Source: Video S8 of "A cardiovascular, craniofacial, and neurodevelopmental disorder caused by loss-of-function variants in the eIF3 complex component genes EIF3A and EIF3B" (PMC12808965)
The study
The authors collected people with variants in EIF3A or EIF3B, then used CRISPR-Cas9 to make zebrafish mutants in the orthologous genes eif3s10 and eif3ba, and examined their development, including heart form and function.

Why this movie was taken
It is a wild-type (eif3ba+/+) sibling at 3 days post-fertilization, the comparison for eif3ba mutant embryos filmed the same way. Embryos were given PTU to prevent pigmentation and genotyped after measurement. The heart is fluorescent, probably from the myl7:EGFP line used in the study (not stated for this movie); colours run from dark purple (low signal) to yellow (high). This is a single-panel output of the PyHeart4Fish software, which draws and labels a cyan box for the ventricle and a red box for the atrium, with areas in µm²; the meaning of the dashed inner boxes is not explained. Capture was 25 frames per second (40 ms per frame); the printed clock runs from 0.04 to 7.44 s in the usable frames. Scale bar 50 µm.

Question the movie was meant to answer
How do the two chambers of this heart look and move over time, and what are the rate and rhythm of their beating?

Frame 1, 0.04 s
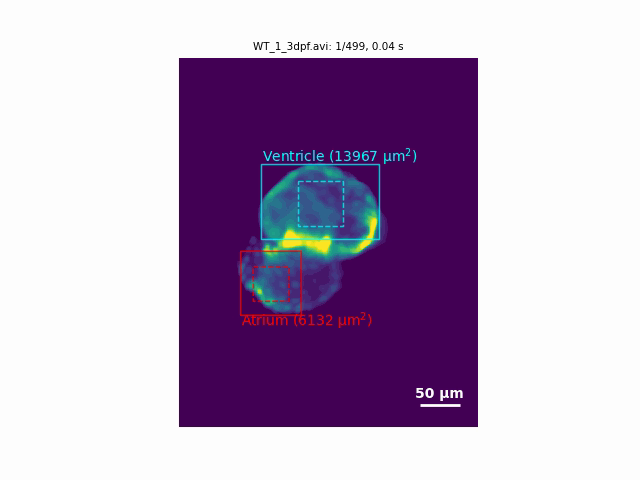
This is the two-chambered heart of a wild-type zebrafish at 3 days, a pump that at this age is already looped and driving blood. In zebrafish generally, pacemaker cells at the venous inflow start each beat. Excitation spreads through the thin atrium, slows at the atrioventricular canal, then sweeps the ventricle, so the atrium empties into a relaxed ventricle before that chamber ejects through the outflow tract. The reporter, probably myl7-driven EGFP, would mark cardiomyocytes, so the signal outlines muscle rather than blood.

The ventricular myocardium gives more signal than the atrial wall, as expected of a thicker muscle layer. The strongest signal lies at the junction of the chambers, probably where canal and ventricular walls overlap or are seen edge-on. The ventricle is broad and rounded around a dimmer interior, which suggests it is relaxed and well filled, though one frame cannot show whether it is filling or about to contract. The atrium is also rounded, and its faint wall extends well beyond its software box, so the printed 6132 µm² underestimates that chamber.

The coming frames test whether the chambers alternate and how fast and regularly they beat, setting the baseline for eif3ba mutants, whose loss of an eIF3 translation-initiation subunit might impair the heart.

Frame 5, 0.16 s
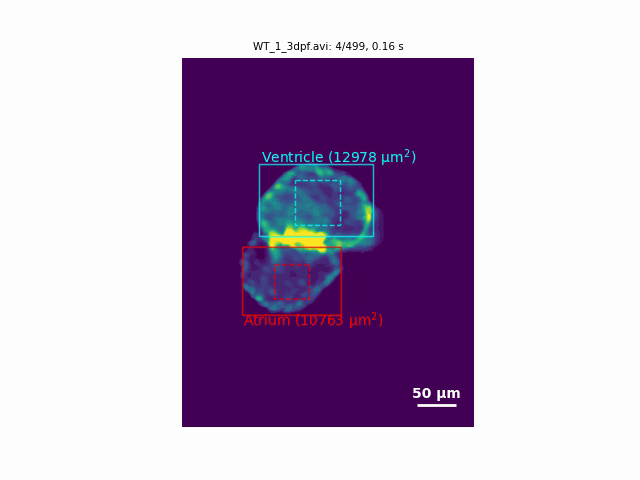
The ventricle has reached the end of filling and is starting to contract while the atrium begins to refill, the first sign of the chambers working in opposition. The ventricle's printed area peaks at 14864 µm² at 0.08 s, eases to 14512, then drops to 12978 by 0.16 s as the chamber narrows and its base lifts away from the atrium. So the opening frame caught it nearly full, just before systole; excitation has probably crossed the canal and is spreading through the ventricular muscle.

The atrium finishes contracting only as the ventricle begins. Its wall opposite the bright margin still draws inward until about 0.12 s, so the handover overlaps slightly. By 0.16 s the atrium is lengthening toward the rising base, and only its wall nearest the ventricle has started to move outward, suggesting early relaxation with venous blood entering. The retreating base may also help by stretching it. The first jump in printed area, from 6132 to 9123 µm², mostly reflects the software box finally enclosing the faint wall; only the later rise to 10763 is likely to be growth.

A full cycle is needed before judging rate.

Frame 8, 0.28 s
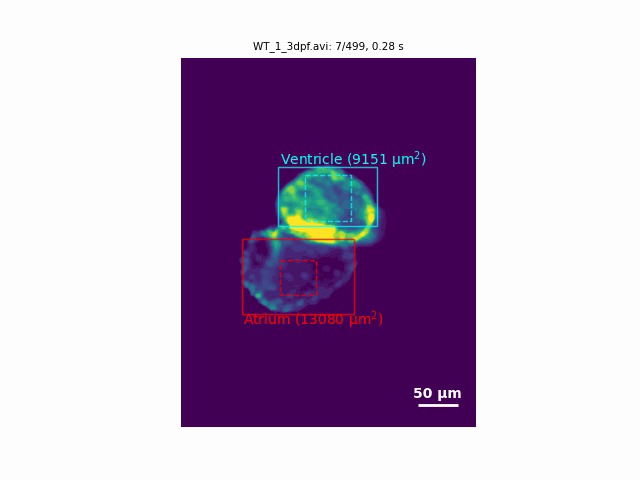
The ventricle is in full systole while the atrium completes most of its refilling. The ventricle's printed area falls from 12978 to 9151 µm², about 38% below its peak, in steps that shrink at the end (1478, 1411, then 938), so contraction is slowing toward end-systole. These areas match the box rectangles rather than the chamber outlines, so this is not an ejection fraction.

The ventricular wall brightens as it closes in, probably because shortening cardiomyocytes thicken and pack more reporter into each area. The wall above the atrioventricular junction moves inward most, while the opposite side hardly shifts. The brightest patch travels with the ventricle, so it is probably mainly ventricular basal muscle, and a thin strand left behind may be the stretched canal.

The atrium does the reverse: it reaches 13080 µm² in shrinking steps, and its wall dims until separate spots, perhaps individual cardiomyocytes, show up, as expected of a thin muscle being stretched by incoming blood.

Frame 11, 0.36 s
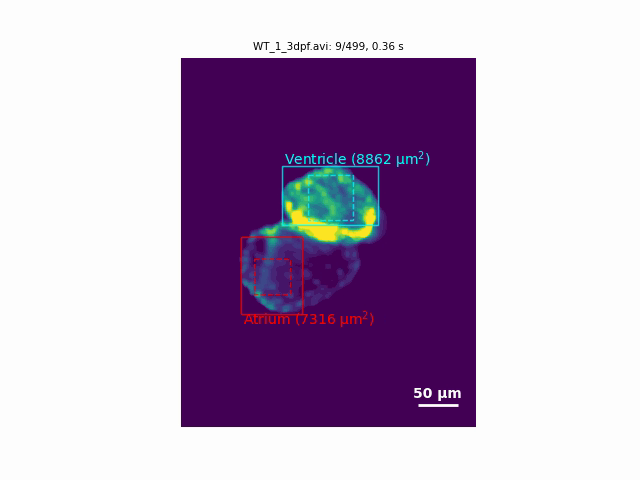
The ventricle is nearing end-systole and the atrium is close to full, so the heart is near the point where the chambers should swap roles. The ventricle's printed area still falls, but only from 9151 to 8862 µm², in steps of 163 and 126 µm² where earlier ones exceeded 900. It is now about 40% below its peak, 0.28 s after it. Its wall on the atrioventricular side creeps inward, and brighter bands cross its interior, probably compacted or folded wall; early trabeculae are possible at this age but not resolved here.

The atrium has not contracted, although its printed area drops from 13632 to 7316 µm². The software box has lost the faint wall, whose outline still reaches at least as far beneath the ventricle as before. That wall is so thin that its spots stand out, probably where each cardiomyocyte is thickest around its nucleus.

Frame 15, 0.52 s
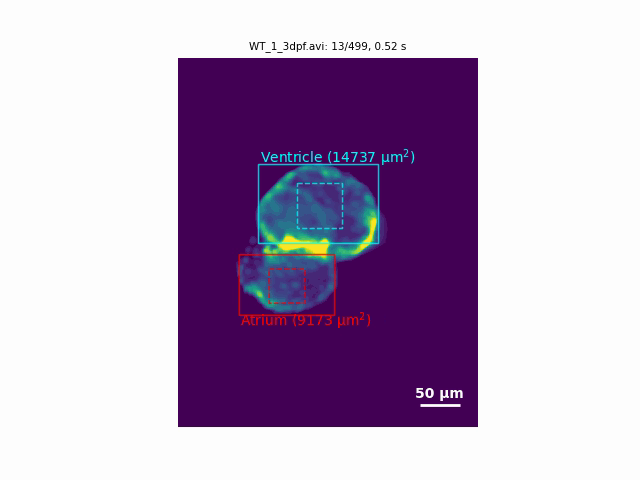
The chambers have now swapped roles: the atrium contracts and the ventricle relaxes and refills, almost certainly with the atrium's blood. The ventricle seems to start relaxing first. Its printed area stays near its minimum, 8749 µm² at 0.40 s and 8788 at 0.44 s, but over that time its muscle dims and one side wall swings outward while the base still rises. That wall is about 12 µm further out at 0.44 s than at 0.36 s, so the flat area hides a change of shape.

By 0.44 s the atrial muscle has also pulled in by about 8 µm along one side margin, with the opposite wall still distended. The ventricle then swells through 11328 to 14737 µm² by 0.52 s, and the whole atrial wall draws inward, taking its box from 14593 to 9173 µm²; the 5209 between is another lost-wall reading. Filling thus takes about 80 ms, against roughly 320 ms from peak to minimum. That speed, matched to atrial shrinkage, suggests atrial contraction drives most of the filling. The base drops so fast at 0.48 s that it smears within one exposure, so the two bright patches there say nothing about whether the canal is open.

The ventricle is almost back to its 0.08 s size, so one cycle is probably near 0.44 s, about 135 beats per minute, if this is the next peak.

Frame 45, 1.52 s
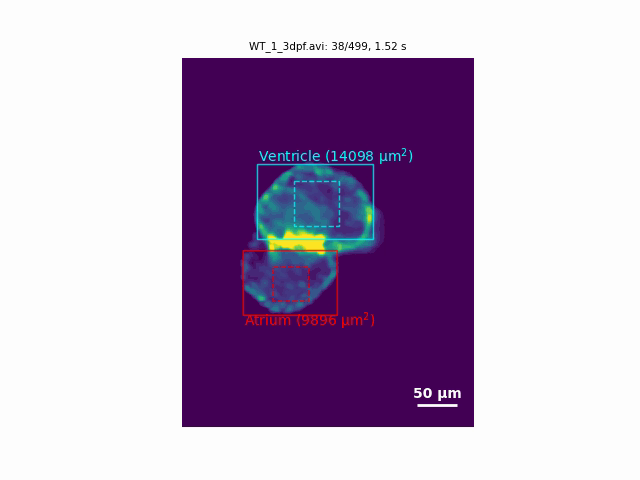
The heart has gone through about two more beats with the same alternation and almost the same chamber sizes, so the pacemaker and conduction path are steady so far. Ventricle and atrium read 14737 and 9200 µm² at 1.44 s, against 14737 and 9173 at 0.52 s. Two cycles in 0.92 s give about 0.46 s per beat, or 130 beats per minute, refining the earlier 0.44 s and 135. Small beat-to-beat variation would be hard to see with 40 ms sampling.

The ventricle again contracts, from 14639 at 1.04 s to 8657 µm² at 1.32 s, while the atrium rises to 14566 by 1.36 s, supporting lost-wall readings as the cause of the earlier dips. At that turn the ventricle becomes wider and flatter at nearly constant area and its muscle dims, so it is probably already relaxing before most of the blood enters. It then refills within 80 ms as the atrium empties.

By 1.52 s, a new systole is beginning: the ventricle shrinks slightly and the atrium starts to expand.

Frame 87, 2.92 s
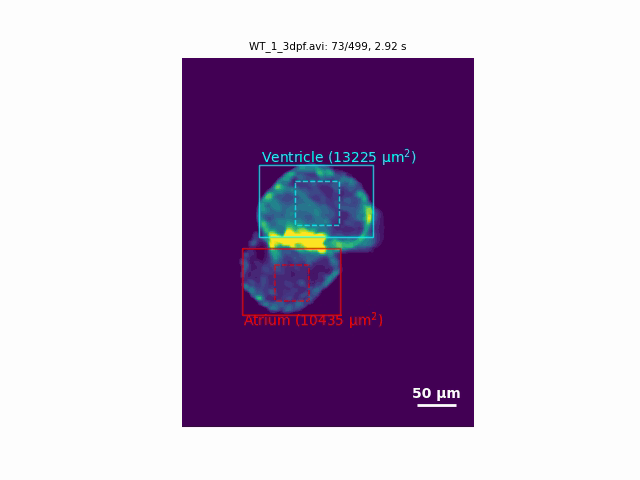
The heart keeps a steady rhythm through about three more beats, with atrium and ventricle still strictly alternating. The ventricle reaches 14801 µm² at 2.84 s against 14737 at 1.44 s, and its minimum is 8598 at 2.72 s against 8657 at 1.32 s. Five beats from 0.52 to 2.84 s give about 0.464 s each, or 129 beats per minute, with no dropped beat or shrinking stroke evident.

This cycle hints at how atrial contraction starts. At 2.76 s the atrial wall brightens along one side margin while the opposite wall is still distended and faint, and by 2.84 s the whole chamber is smaller. Excitation probably enters at that side, near the venous inflow, although a wall seen edge-on could also look bright. The 4721 µm² reading encloses just this bright margin, so regional brightening may contribute to such dips.

By 2.92 s, the ventricle is in early systole and the atrium is refilling.

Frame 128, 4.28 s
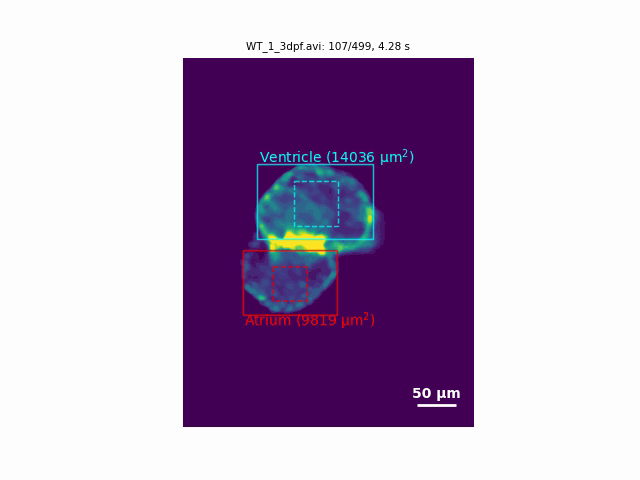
The heart has completed about three more beats without losing pace or stroke, which suggests steady pacemaker firing and reliable conduction to the ventricle. The ventricular minimum reads 8656 µm² at 4.12 s against 8598 at 2.72 s, three beats at about 0.467 s, or 129 per minute. The atrium peaks at 14566 µm², as it did at 1.36 s.

The handover between chambers also repeats. Along the same side margin, the atrial muscle has already pulled in slightly at 4.12 s and brightens further at 4.16 s, while the opposite wall stays faint and has barely begun to move; the ventricle has by then widened to 10859 µm². An edge-on wall could look bright, but it would not by itself explain the inward pull, so atrial contraction probably starts at that margin. By 4.20 s the atrium has drawn in and the ventricle reads 14673 µm². The ventricular wall on the side away from the canal is still bright then, so it may relax last.

By 4.28 s, the next systole is beginning.

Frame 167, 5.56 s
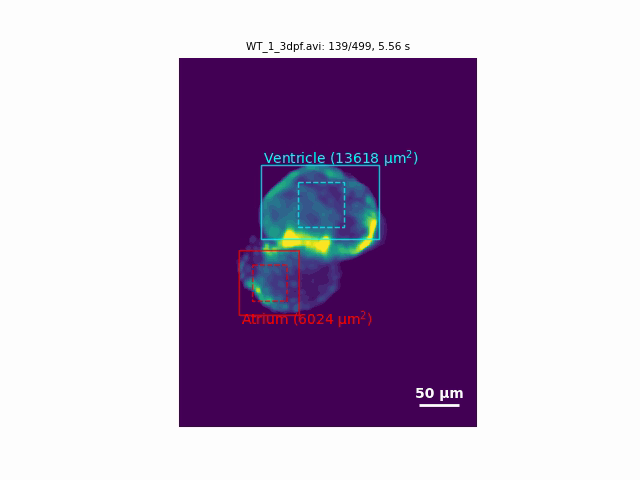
The heart keeps its pace through nearly three more beats, and the ventricle fills to the same size. It reads 14801 µm² at 5.16 s, as at 2.84 s, and ten beats since 0.52 s average 0.464 s, still about 129 per minute with no sign of a pause or a blocked beat.

This handover supports a directional atrial contraction. At 5.52 s the muscle has brightened and pulled in along the same side margin, while the opposite wall has not moved. By 5.56 s the brightening reaches mid-chamber and the opposite wall is drawing inward, though still faint. Slightly later in the previous beat, at 5.12 s, the signal was more even. Contraction thus probably crosses the atrium from that side, presumably the venous inflow, with the far wall partly recoiling as blood leaves. The ventricle swells from 9308 to 13618 µm² in those 40 ms.

Ventricular systole is fast at first: about 84% of its area loss occurs within 160 ms of the peak. The slow remainder, down to 8561 µm² at 5.48 s, is partly a change of shape, because the chamber is already widening and its muscle dimming by then.

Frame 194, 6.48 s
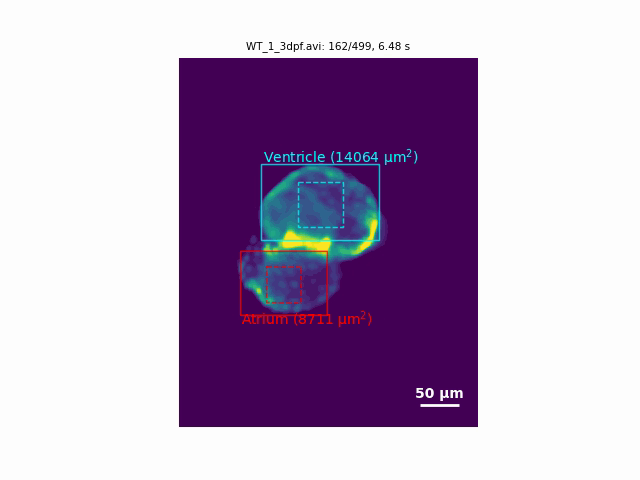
The heart holds its rhythm and stroke through two more beats. The ventricle is nearly full again, at 14064 µm² against 13618 at 5.56 s, with the atrium well into systole. Its peak reads 14899 µm² at 6.08 s against 14864 at 0.08 s: thirteen beats averaging 0.462 s, or 130 per minute.

The frames catch each handover at a slightly different point. Ordered by ventricular size (6.00, 5.56, 6.48, then 6.08 s), the atrial muscle brightens first at the same side margin, then mid-chamber, then at the opposite wall. This strengthens the case for contraction spreading from that margin, although passive recoil could thicken the far wall.

The two chambers' area changes are not mirror images. The ventricle makes about 84% of its loss between 6.08 and 6.24 s, but the atrium gains only about 65% of its increase by then. The atrium keeps lengthening toward the rising ventricular base until 6.40 s, by which time the ventricle is already widening and dimming. So it probably still takes in venous blood through the end of ventricular systole and the start of relaxation, perhaps helped by stretch from that base.

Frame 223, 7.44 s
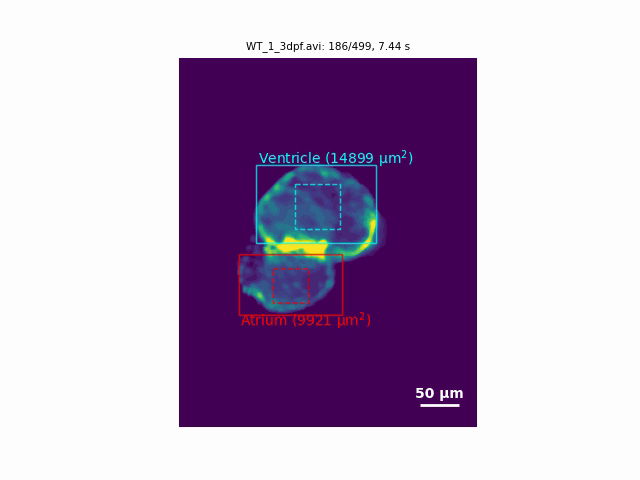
The heart ends the usable frames still in steady two-chamber rhythm, with the ventricle full just after atrial emptying. It reads 14899 µm² at 7.44 s, as at 6.08 s, and sixteen beats since 0.08 s average 0.46 s, or 130 per minute. The ventricle's minimum is 8597 µm² at 7.28 s, so its box shrinks about 42% on each beat, with no visible pause, block or weakening. When each drop of the ventricular base is timed between frames, intervals stay between about 0.45 and 0.47 s, no more spread than the 40 ms sampling could produce.

The handover runs as before: the ventricle flattens at nearly constant area by 7.32 s, and the atrial muscle brightens along one margin by 7.36 s. About 85% of ventricular refilling follows within 80 ms, consistent with an atrial kick.

The bright basal band shows a narrow gap at its end nearest the atrial margin as the ventricle fills, probably because relaxing muscle thins there. For the mutants, this gives a baseline of regular, strictly alternating beats.

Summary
This wild-type heart works as two pumps in series, with the thin atrium filling the thicker-walled ventricle, which then ejects. The movie opens in mid-handover: the 0.04 s frame nearly matches 5.56 s, with the atrium contracting and the ventricle filling. The ventricle peaks at 0.08 s and contracts quickly until about 0.24 s, then more slowly. Its wall is brightest near 0.36 s, probably because shortening cardiomyocytes thicken and concentrate the reporter. The box area stays near its minimum at 0.40-0.44 s, but the muscle is already dimming and the chamber widening, so relaxation has probably begun. Meanwhile the atrium refills and its stretched wall dims. The atrium then draws in, one side margin first, and the ventricle swells within about 80 ms, nearly full again by 0.52 s. This cycle repeats through 7.44 s. In the kymograph, the bright ventricular base makes a sawtooth, rising slowly until just before refilling and then dropping abruptly, with similar height each time. Pacemaker firing and conduction are not imaged; their steadiness is inferred from this regular, alternating motion. The reporter shows muscle, so blood flow and valve action are inferred too.

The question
The movie answers rate and rhythm clearly. Sixteen ventricular peaks after the first, from 0.08 to 7.44 s, average 0.46 s per beat, about 130 per minute. Intervals timed from the base's drop stay within about 10 ms of that, no more than 40 ms sampling could produce, and there is no pause, dropped beat or weakening. Alternation is clear in 0.36 s (ventricle small, atrium full) against 1.52 and 7.44 s (ventricle large, atrium reduced).

Chamber size is only partly answered. The ventricular box shrinks about 42% per beat, but it is a rectangle and not an ejection fraction. Atrial areas are unreliable when the faint wall is missed, as at 0.04, 0.36 and 5.56 s. This is one embryo, and the mutant comparison needs other movies.

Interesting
First, the atrium keeps lengthening toward the rising ventricular base late in ventricular systole and into early relaxation. Ventricular contraction may help fill the atrium by pulling on it. The shared motion is certain, the suction only a guess. Tracking red cells at the inflow while pausing only the ventricle optogenetically would test it.

Second, atrial contraction appears to cross the chamber. One margin brightens and pulls in by about 8-10 µm while the opposite wall is still distended (2.76, 5.52 s). With the beats lined up by phase, the brightening reaches mid-chamber about 40 ms after the margin and the far wall about 80 ms after it. I am fairly confident of the order, less so that the margin is the venous inflow or that the delay is electrical, because far-wall recoil could contribute. Fast calcium or voltage imaging, with contraction blocked, would show the direction of excitation.

Third, the ventricle widens and dims at nearly constant box area before rapid filling (0.36 to 0.44, about 1.36 and 7.32 s), while its base still rises. This is probably early relaxation, beginning before the atrial margin contracts. I have moderate confidence, because one plane cannot give volume or show when blood enters. High-speed light-sheet imaging of muscle and blood would separate relaxation, valve opening and filling.

